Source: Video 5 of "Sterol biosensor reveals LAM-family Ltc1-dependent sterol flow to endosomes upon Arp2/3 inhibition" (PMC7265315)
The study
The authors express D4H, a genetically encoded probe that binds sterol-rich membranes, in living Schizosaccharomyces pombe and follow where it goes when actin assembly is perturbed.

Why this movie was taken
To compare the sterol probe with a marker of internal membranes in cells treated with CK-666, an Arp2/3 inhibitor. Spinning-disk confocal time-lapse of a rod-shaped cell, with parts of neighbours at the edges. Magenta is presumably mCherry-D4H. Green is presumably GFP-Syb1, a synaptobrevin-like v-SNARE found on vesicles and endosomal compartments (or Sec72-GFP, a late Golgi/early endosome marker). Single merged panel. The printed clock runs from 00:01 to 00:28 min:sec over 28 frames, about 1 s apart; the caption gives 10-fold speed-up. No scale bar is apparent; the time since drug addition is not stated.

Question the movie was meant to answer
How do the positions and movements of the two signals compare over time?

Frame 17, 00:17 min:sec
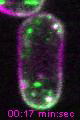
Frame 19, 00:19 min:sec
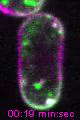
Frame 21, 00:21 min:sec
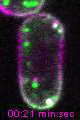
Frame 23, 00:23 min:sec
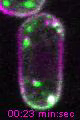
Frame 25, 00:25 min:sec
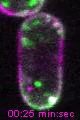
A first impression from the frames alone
A sterol-rich, Syb1-poor spot may pass its Syb1 partner and end at the flank, becoming paler (more Syb1) after contact. Seen: at 14-20 s a D4H spot with little Syb1 sits on the interior side of the Syb1 body. It lies on the mid-cell side at 21 s, overlaps at 22 s, is on the flank side at 23-24 s, and pale D4H membrane lies near or at the flank at 25-28 s. From 23 s the D4H membrane looks paler, meaning more Syb1. The Syb1 body shifts the other way, toward the cell axis, and dims from 26 s. Earlier notes read this as turning, tethering or parting. Read as one sequence, it looks more like a directed pass over roughly 6 s, much slower than cable transport, with a brief contact that might move some Syb1 onto the sterol carrier (kiss-and-run exchange or endosome maturation). Inference: one-track identity is not proven, because a second Syb1-poor D4H spot appears nearby at 25 s and both signals could change by focus.

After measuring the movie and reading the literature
Sterol spot slides past a Syb1-rich body
In one drug-treated fission yeast cell a sterol-rich dot appears to cross from one side of a Syb1-rich body to the other in about 4 seconds, but this single event does not show that the dot gained Syb1, was actively driven, or is the same object later seen at the cell edge.

This is one event in one cell, in the only D4H/Syb1 movie, and the tests that would settle it (fast simultaneous two-colour volumes, raw channels, bleaching the Syb1 body) cannot be run here.

In fission yeast treated with CK-666, sterols leave the plasma membrane for internal compartments, most of which carry the SNARE Syb1. The question was whether one sterol-rich, Syb1-poor spot passes a Syb1-rich body, gains Syb1 and ends at the flank.

The pass is seen. The spot lies beside the body in 11 of 11 frames at 14-24 s: on the interior side to 20 s, mid-cell side at 21 s, overlapping at 22 s, flank side at 23-24 s. It shifts about 0.85 um in 4 s; the frame does not drift.

Syb1 gain is not established. Before contact, green on the spot already exceeds the blur of its neighbour in 6 of 8 frames. The corrected Syb1/D4H ratio is 0.53 on average before and 0.51 and 0.72 at 23-24 s, p = 0.40, with only two points. Green amplitude is high at 24 s (p = 0.089). Of five ways to choose the later objects, one, which counts signal fused with the flank membrane at 26 s, gives p = 0.028 for a gain; the other four do not pass 0.05. The frames of closest contact cannot be read at all.

Directed motion is not established either. The path is no straighter than random steps of the same size (P = 0.19; 0.45 for the best window). Against plain wandering, two D4H tracks in the Sec72 movie seldom travel as far in 4 s, and only 1 of 8 short contacts there ends on the opposite side. The driving cause is untested.

The flank end is ambiguous: two D4H objects are present at 25 s, and a pale one already stood there at 15-16 s. The Syb1 body's late dimming resembles its fading at 2-7 s, so focus is sufficient.

My reading, at about 60%, is a passing sterol compartment with no proven exchange, its paler colour coming from overlap with Syb1-bearing membrane. Transfer is about 8%.

The nearest known result is the source paper, which reports D4H and Sec72 signals overlapping and separating, and strong D4H/Syb1 colocalisation; its Fig. 3D seems to show this cell but crops this body out. Seconds-long kiss-and-run with cargo flow is established in worm and human endosomes. What is left as new is a single undescribed pass.

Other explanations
1. Contact transfers Syb1 (kiss-and-run or maturation): 8%. For: 24 s amplitude and the p = 0.028 variant. Against: 4 of 5 ratio tests have p > 0.05, ratio 0.38-0.48 at 27-28 s, prior Syb1 in 6 of 8 frames. Decisive frames unreadable.
2. Different D4H objects: about 50% for the flank end, about 20% for the pass itself (5.3 px jump at 20-21 s); overlaps with the best explanation. For: two candidates at 25 s, earlier flank object. Against: one candidate per frame near the body at 20-24 s.
3. Rotation or focus of one two-domain body: 12%. For: the body fades in and out at 2-7 s. Against: separation grows from 1.8 to 6.6 px with D4H amplitude kept.
4. Directed slow transport: 12%. For: displacement exceeds nearly all windows in the Sec72 movie. Against: P = 0.19 and 0.45 against random directions.
5. Display or codec artefact: about 5% for the pass, appreciable for colour. Green is saturated on the body and D4H shows dark boxes there. But Syb1-poor spots (fit 5 +/- 10 at 25 s; ratio 0.03 at 17 s) show that magenta does not by itself create green.

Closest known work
Nearest: PMC7265315 (opened, source). Same compartments; reports transient D4H/Sec72 overlap and separation and D4H/Syb1 colocalisation. Left as new: only this one D4H/Syb1 side-to-side pass, without demonstrated exchange.
PMC9359993 (opened, passages): kiss-and-run of Rab5 and Rab11 vesicles on sorting endosomes, residence times in 4 s or 7 s steps, with cargo flow and genetic tests, in C. elegans and HeLa. Similar timescale; no transfer is shown here.
PMC6504898, PMC10950332 (search abstracts only): mixing and contact at yeast Golgi; related in kind.

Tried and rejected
Sample drift: no frame moved more than 0.3 px. Ratio rise: five object choices tested, 1 of 5 below 0.05, only when the fused 26 s signal is counted. Directed motion: not shown against random directions, but the Sec72 tracks move less. Polar spot as a ratio control: unusable, saturated in both channels. File names do not match content: V5 shows a 4-60 min D4H series.

